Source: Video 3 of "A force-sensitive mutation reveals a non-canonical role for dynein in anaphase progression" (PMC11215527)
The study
The authors make missense mutations in the fly Dynein heavy chain gene and test their effects on dynein's functions in the animal, in cells and with purified motors. One of them, S3372C, changes a single serine to cysteine in the microtubule-binding domain.

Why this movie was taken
To compare dynein in mitosis in live preblastoderm-cycle embryos from control (left) and S3372C homozygous (right) mothers. GFP-Dlic (Dynein light intermediate chain) labels dynein complexes; Spc25-RFP labels kinetochores. Rows: top, merge (GFP-Dlic green, Spc25-RFP magenta); middle, GFP-Dlic alone; bottom, Spc25-RFP alone. Spinning disk confocal, single focal plane, one image every 5 s. Each genotype has its own clock (min:s). Scale bar 10 µm. The file opens with a title card, and the same sequence is shown twice; the second loop includes pauses with arrows added by the authors.

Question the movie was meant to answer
Where is dynein during mitosis, relative to kinetochores, how does this change over time, and does it differ between control and S3372C embryos?

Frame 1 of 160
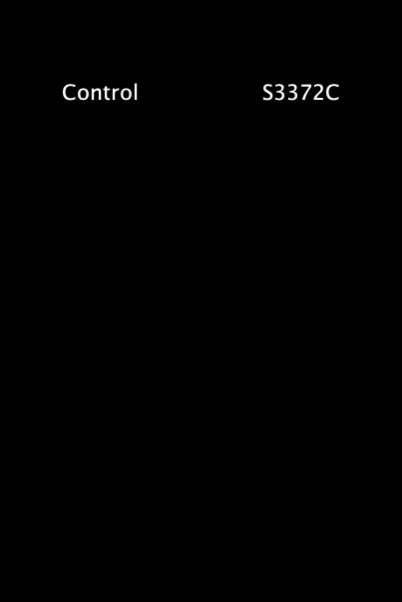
The system is the early Drosophila embryo, a syncytium whose nuclei divide rapidly in shared cytoplasm using proteins loaded by the mother, which is why the mother's genotype matters here. Each nucleus builds a spindle between two centrosomes, and the kinetochores, marked by the Ndc80-complex subunit Spc25-RFP, attach chromosomes to its microtubules. Dynein, followed through its light intermediate chain GFP-Dlic, walks toward microtubule minus ends, which lie mostly toward the spindle poles. From other work, dynein helps position centrosomes and focus poles. It is also recruited to unattached kinetochores through the RZZ complex and Spindly, captures microtubules there, and then carries checkpoint proteins poleward once attachments form. That stripping helps silence the spindle assembly checkpoint, allowing the anaphase-promoting complex to trigger sister separation.

S3372C alters one residue in the domain that grips the microtubule. The comparison therefore tests whether mutant dynein still reaches kinetochores and, separately, whether it leaves them on time. Persistent kinetochore dynein with delayed anaphase would suggest a failure of transport or checkpoint silencing; absent dynein would suggest failed recruitment.

This opening card only names the two genotypes; no embryo is visible yet, so neither mitotic stage nor dynein location can be judged.

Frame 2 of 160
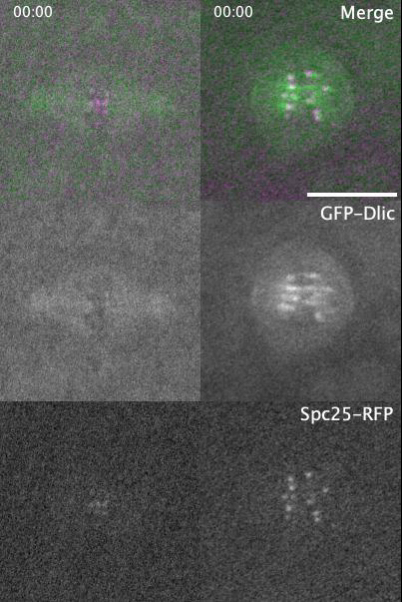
Dynein carrying S3372C reaches kinetochores, so the mutation does not block recruitment. In the mutant, GFP-Dlic is concentrated at or close to many Spc25 spots and extends from them in short streaks along the spindle axis, probably dynein on kinetochore microtubules. Some of its kinetochores form a fairly even row while others are scattered, which fits prometaphase or an imperfectly aligned metaphase. GFP-Dlic also fills a rounded zone around them, probably the spindle region bounded by remnants of the nuclear envelope.

In the control, a compact kinetochore group sits midway between two weak GFP-Dlic zones about 13 µm apart, probably the spindle poles. Dynein is not enriched on these kinetochores, and the signal even dips there, as expected if attached kinetochores have already shed it.

This is not yet evidence of failed removal: the clocks are separate, the spindles may be at different stages, and the control signal is much noisier. Whether mutant dynein later leaves is the key test.

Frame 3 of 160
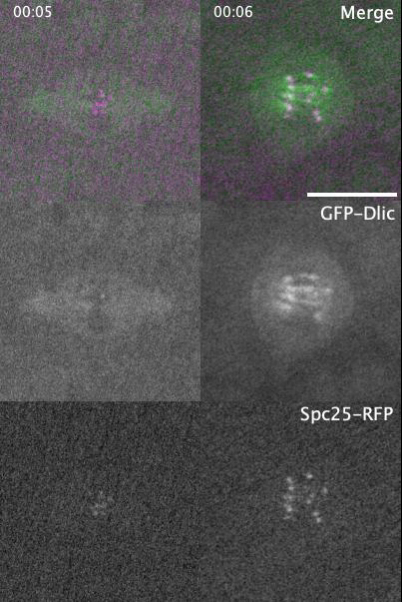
Neither spindle has entered visible anaphase over these 5-6 s. In the mutant, the kinetochores keep the same arrangement, one tidy row facing a looser group about 3 µm away. Sister sets being pulled apart in anaphase should have separated measurably, so this steady spacing argues for a spindle still in prometaphase or metaphase. S3372C dynein also stays put: GFP-Dlic still marks kinetochores and the same streaks. Some streaks run between the two kinetochore groups as well as outward, so my earlier reading of them as dynein on kinetochore microtubules is less secure.

In the control, dynein is spread thinly through both half-spindles, leaving a gap around the central kinetochores, consistent with most attached kinetochores holding little of it. One compact GFP-Dlic spot now stands out at the edge of that cluster. It is the strongest dynein spot anywhere in this view and overlaps a weak Spc25 spot, so it is probably dynein still held by a single kinetochore, perhaps one that attached late.

A few seconds of persistence in the mutant does not yet show delayed removal.

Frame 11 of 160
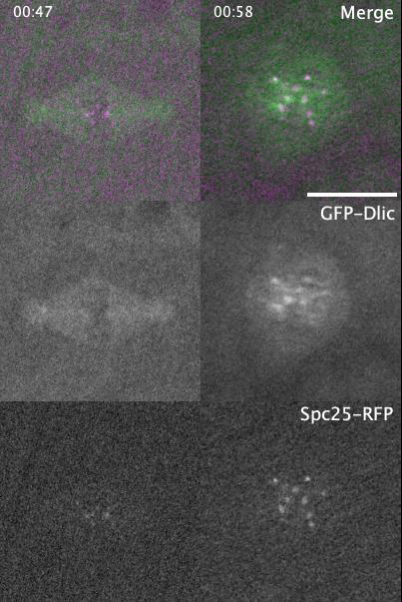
Mutant dynein stays on kinetochores for almost a minute without anaphase starting. Around 0:26-0:39 the mutant's Spc25 spots form two facing rows about 3 µm apart, probably sister kinetochores pulled toward opposite poles, so the "looser group" I described earlier looks more like the sister row. The rows do not move apart; by 0:58 they are less regular, as kinetochores shift within the spindle or in and out of the single focal plane. GFP-Dlic still coincides with many of them and with the streaks, though somewhat more weakly. If these kinetochores are attached, dynein is not clearing from them efficiently, perhaps because poleward transport is impaired.

The control sheds the last dynein visible at its kinetochores and then starts to part its sisters. At 0:10 two GFP-Dlic spots stand out, one on a kinetochore at the edge of the cluster and one just poleward of the cluster, as if some dynein were moving off along kinetochore microtubules. By about 0:15 neither rises above the noise, although leaving the focal plane could also remove them. Dynein remains in the half-spindles and toward the poles. The two Spc25 rows sit only about 1.1 µm apart at 0:26, widen to 1.4 µm by 0:41 and reach 2 µm by 0:47, probably the first movement of anaphase, although stretching of still-joined sisters could explain the early part.

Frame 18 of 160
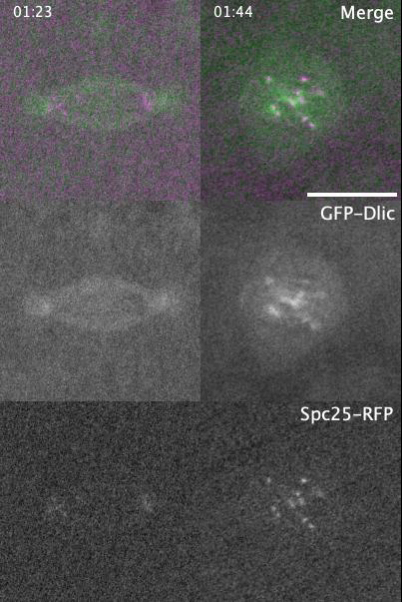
The control embryo is now in full anaphase: its sister kinetochores, about 2 µm apart at 0:47, are 2.7 µm apart by 0:52 and about 10 µm by 1:23. The poles stay about 13 µm apart, so nearly all of this is chromosome-to-pole movement (anaphase A), at just over 0.1 µm/s per set, close to the 0.1 µm/s known from later syncytial cycles [PMC3080273]. Cohesin must therefore have been cut, with no checkpoint block remaining. Control dynein gathers at the poles, just beyond the arriving kinetochores, without clear enrichment on them. It also comes to outline the spindle, perhaps on the surrounding membranes, as the gap the chromosomes occupied disappears.

Over 46 s of its own clock, the mutant shows no sister separation. Its kinetochores shuffle within a still rounded spindle region, and S3372C dynein remains on many of them and on nearby streaks, even brightening in a central patch. Persistent dynein and no anaphase through 1:44 fit defective stripping or checkpoint silencing, but unstable attachments could also explain both, and the clocks share no mitotic starting point.

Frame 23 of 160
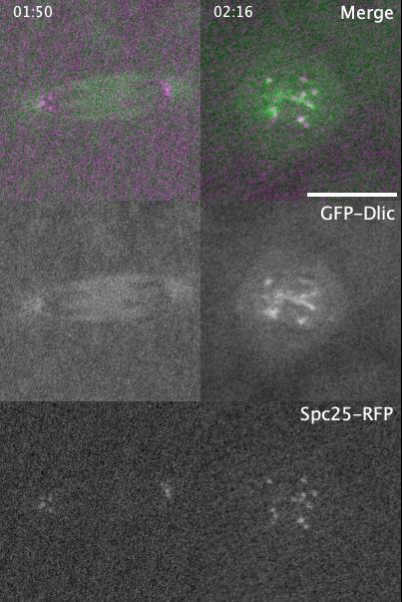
The control spindle now adds elongation (anaphase B) to chromosome-to-pole movement. Its dynein-marked poles move from about 13 to 15.5 µm apart as the sister kinetochore sets go from about 10 to 13.5 µm, so roughly two-thirds of this later separation comes from the poles moving apart. Anaphase A is thus nearly over before elongation begins, as in later syncytial cycles [PMC3080273]. The spindle also narrows. Control dynein fades slightly at the poles and fills the region between the chromosome sets, probably on interpolar microtubules or remnant membranes, without concentrating on the kinetochores. Midzone sliding, cortical or cytoplasmic dynein pulling, or both could drive the elongation; these frames cannot separate them.

The S3372C spindle has still not begun anaphase at 2:16. Its kinetochores shift into two loose groups about 3-4 µm apart, but the sets do not travel poleward. Mutant dynein stays on many of them and sharpens into streaks between and beside them, so it appears to be held there or continually replaced rather than cleared. That strengthens the case for prolonged arrest, though checkpoint activity itself is not visible.

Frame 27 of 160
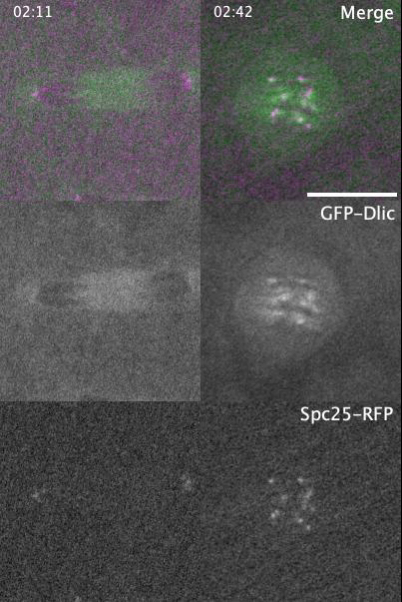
The control has moved into late anaphase or early telophase. Its sister kinetochore sets go from about 13.5 to nearly 17 µm apart in 21 s, and because they were already close to the poles, most of this is probably continued spindle elongation. Control dynein now splits into a central block, probably on interpolar microtubules or membranes, and a weak pole signal, with a clear gap on the midzone side of each kinetochore set. Those gaps are probably the trailing chromosome arms, packed densely enough to exclude GFP-Dlic; re-forming nuclear envelopes might contribute but are not labelled.

The S3372C spindle remains in a prolonged metaphase-like state through 2:42. Its kinetochores form two loose rows still about 3-4 µm apart, so paired sisters under tension remain plausible. Mutant dynein stays on or beside many of them, and its streaks become more parallel to the spindle axis, suggesting that microtubule bundles are present and dynein can associate with them. That makes simple failure to bind microtubules less likely, but does not show that the motor moves along them.

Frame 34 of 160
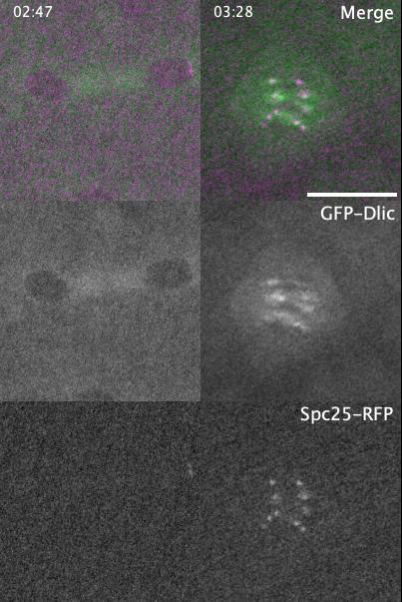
The control embryo is finishing mitosis and rebuilding its nuclei. The gaps in control GFP-Dlic round up into smooth ovals just under 4 µm across, which probably means nuclear envelopes are closing and keeping cytoplasmic dynein out. That makes envelope re-formation more important than my earlier chromosome-arm explanation. The dynein-rich block between them narrows and fades, probably as the midzone and remnant spindle dismantle. Spc25 dwindles to a faint spot on the poleward side of one nucleus, fitting Ndc80-complex loss at mitotic exit, although drift out of the focal plane could contribute.

The S3372C spindle is still arrested at 3:28, over three minutes into its clock; the control went from sister separation to daughter nuclei in about two. Its kinetochores settle into clearer facing rows, still just over 3 µm apart, so sisters are probably bioriented and under tension. Grossly failed attachment is therefore less likely, yet mutant dynein remains on them and on streaks spanning the space between rows, perhaps on bridging microtubule bundles.

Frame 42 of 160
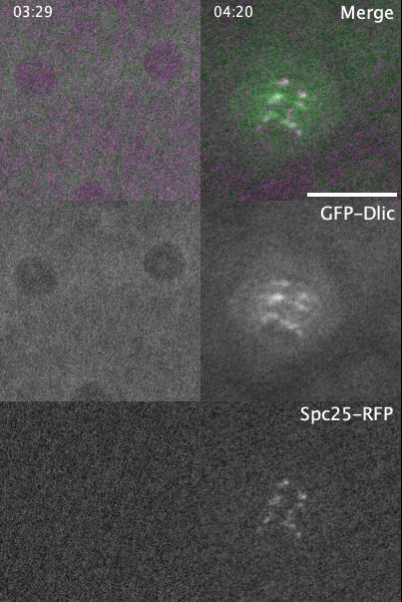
The control embryo has left mitosis and settled into interphase. Its two daughter nuclei round up into even discs about 4-5 µm across that still exclude cytoplasmic dynein. The lighter centre in one of them disappears by about 3:24, perhaps as a dimpled or lobed nucleus smooths out. Dynein between the nuclei fades into the cytoplasm by about 3:13-3:24, fitting disassembly of the remnant spindle. The nuclei stay about 14-14.5 µm apart, so spindle-driven separation is essentially over, and the last Spc25 spot is gone.

The S3372C spindle is still in mitosis at 4:20, with no anaphase. Its facing kinetochore rows hold until about 4:00, then become irregular and converge at one side, through movement within the spindle or across the focal plane. That loosens the geometry behind my biorientation reading, though unstable attachment is not shown. Mutant dynein remains on many kinetochores, while its streaks become shorter and patchier. Continued kinetochore dynein therefore accompanies the arrest, but cause and consequence remain unseparated.

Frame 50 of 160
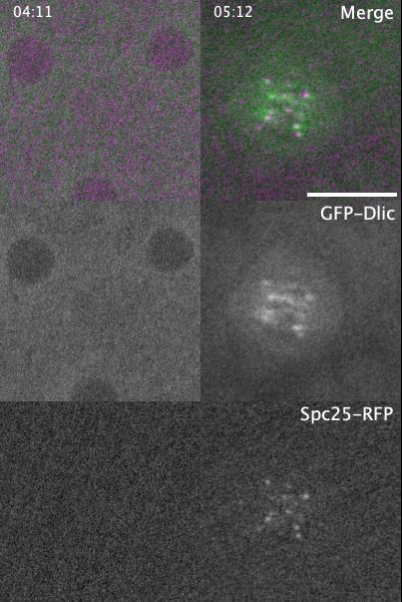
The control embryo's daughter nuclei are now growing in interphase. They enlarge from about 4.4 to 5 µm across, probably by importing nuclear proteins and decondensing chromatin, and still exclude cytoplasmic dynein. They also move from about 14 to 15.5 µm apart, so separation had not fully ended as I suggested; astral microtubules probably help space them. Both daughters drift together as well, but the part of a third nucleus in view mainly grows and does not clearly move with them, so the drift may belong to this pair rather than to the whole surrounding cytoplasm. No kinetochore Spc25 or dynein has returned.

The S3372C spindle passes 5 min still without anaphase. Its kinetochores rearrange around 4:40-4:50 into two loose groups whose outer members lie about 4 µm apart, with some between, and neither group travels poleward. Mutant dynein first lies along parallel streaks, then by 5:12 shows bright spots at several kinetochores with a streak still spanning the middle. The spindle thus keeps its bundles and remains dynamic while arrested. This fits impaired stripping, though repeated loss of attachment and re-recruitment of dynein could look similar.

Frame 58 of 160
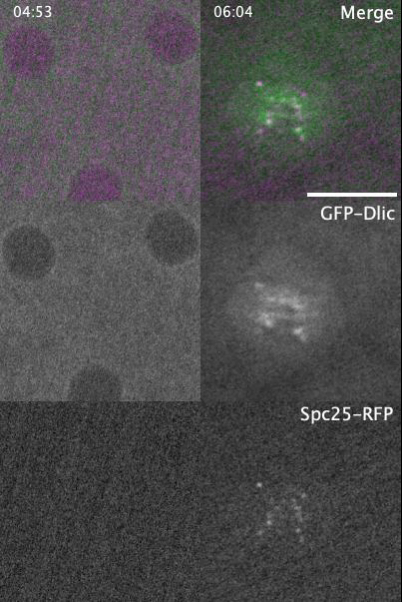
The S3372C spindle is still arrested at 6:04, but its kinetochores have sorted themselves again. Those lying between the two groups at 5:12 are mostly gone from the middle by about 5:58, leaving two loose rows about 3.5-4 µm apart. A return to this spacing, rather than continued travel poleward, suggests that sisters are still joined and that opposing pulls repeatedly restore the arrangement, though kinetochores leaving the focal plane could contribute. Mutant dynein remains at many kinetochores and on parallel streaks bridging the rows. Its level is uneven: within one row, kinetochores with similar Spc25 range from bright GFP-Dlic to barely more than the spindle around them, perhaps because attachment or dynein turnover differs between kinetochores.

The control daughter nuclei keep growing in interphase, from about 5 to 5.6 µm across, roughly a 40% volume gain if they are spherical. They still exclude dynein and show no kinetochore Spc25. All three visible nuclei now shift the same way, which suggests some shared cytoplasmic movement.

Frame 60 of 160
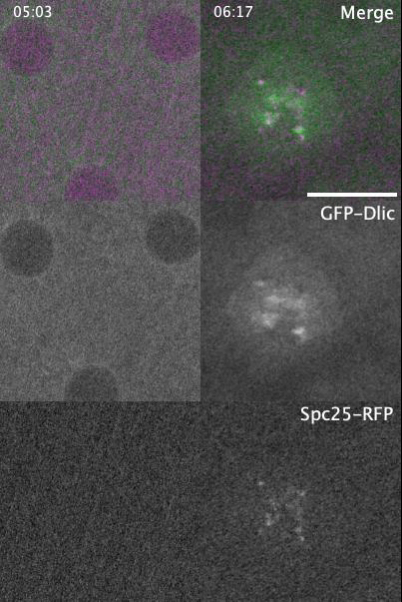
The S3372C spindle remains arrested at 6:17, and its kinetochores still hold their dynein. One facing row stays fairly straight while the other loosens, with a few kinetochores lying nearer the middle, but the outer spacing is still about 3.5 µm and neither set moves poleward. Over these 13 s the parallel GFP-Dlic streaks break up into shorter patches, while a kinetochore pair at one edge of the spindle keeps a bright dynein signal. Mutant dynein on the bundles therefore appears to rearrange within seconds, through bundle movement, dynein exchange or shifts across the focal plane, while some kinetochores retain theirs. Differences between kinetochores also persist: one at the opposite edge of the same row has similar Spc25 but only about a quarter of the dynein signal above the surrounding spindle, so retention is not uniform.

The control nuclei remain in interphase at close to 6 µm across, still excluding dynein, with no sign of a new mitosis.

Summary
Dynein is normally recruited to kinetochores that still need attachment, then carries checkpoint proteins poleward along microtubules once they attach (known from other work). The control embryo fits the later part of that cycle. Its GFP-Dlic lies along the half-spindles and at the poles, with a brief trace at the kinetochores until 0:10. Sister rows about 1.1 µm apart at 0:26 reach 2 µm by 0:47 and about 10 µm by 1:23, nearly all by chromosome-to-pole movement. Spindle elongation then helps take them to nearly 17 µm by 2:11, while dynein fills the region between the sets. By 3:29 Spc25 is undetectable and dynein is excluded from two round daughter nuclei, which grow from under 4 µm at 2:47 to nearly 6 µm by 5:03.

The S3372C spindle is already in a prometaphase- or metaphase-like state when first seen and remains there through 6:17. Its kinetochores rearrange repeatedly but never separate toward the poles. Mutant dynein stays on many of them and on changing streaks nearby, probably microtubule bundles. The kinetochore GFP-Dlic signal falls by only about 14% over the movie and Spc25-RFP by about 19%, so bleaching could account for the loss and no clearing is evident.

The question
In the control, dynein is in the half-spindles and at the poles before anaphase, then between the separating chromosomes, and finally in the cytoplasm outside the nuclei. At the kinetochores it shows only two small spots, at or just poleward of them at 0:05-0:10, which the authors mark with arrows; they are lost by about 0:15 (frames 3, 4, 5). In S3372C, dynein persists on many kinetochores and streaks for over six minutes without anaphase (frames 11, 27, 42, 60).

The movie answers location and genotype difference clearly for these two spindles, but timing only partly. Control prometaphase is not seen, so normal loading and most of the removal are missed; the clocks are not aligned to a mitotic event; and there is one spindle per genotype. The arrest itself is not peculiar to this spindle: mutant spindles in the companion microtubule movies also stay bipolar without anaphase, one for nearly 11 min. This movie does not show whether retained dynein causes the arrest. In fly embryos the checkpoint is dispensable for normal divisions but still acts when attachment is faulty, and loss of the dynein adaptor Spindly arrests most early embryos in metaphase [PMC6027351]. Either a checkpoint that cannot be silenced or one kept on by poor attachment therefore remains possible.

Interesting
1. The mutant's kinetochore rows are usually about 3 µm apart from the first frame onward, against about 1.1 µm in the control shortly before its sisters part. Sisters could be overstretched or losing cohesion during a long arrest, as in human cells held in metaphase, including by a Spindly mutant that cannot silence the checkpoint [PMC3149067]. The rows may instead not be sister pairs at all. I am unsure, because one focal plane cannot pair them. Three-dimensional imaging with centromere and cohesin markers would test this.

2. Mutant dynein shows no pole accumulation like the control's and fills a steady rounded zone about 12 µm across. A mutant spindle in the companion microtubule and chromatin movie is similarly broad, with blunt ends and asters set apart from them, so the shape is probably real and focused poles may be lacking. Impaired poleward delivery, or poles out of plane here, remain possible. Confidence is low to moderate. Imaging centrosomes, tubulin and GFP-Dlic through the whole spindle would separate these.

3. Mutant kinetochores differ in dynein: at 6:17 two in the same row have similar Spc25 but differ about fourfold in GFP-Dlic above the surrounding spindle. Attachment or dynein turnover may vary between them. I am fairly sure of the unevenness, not its cause. Photobleaching single kinetochores, and imaging Mad2 or Spindly alongside GFP-Dlic, would show whether dynein is trapped or being replaced, and whether its level follows attachment.

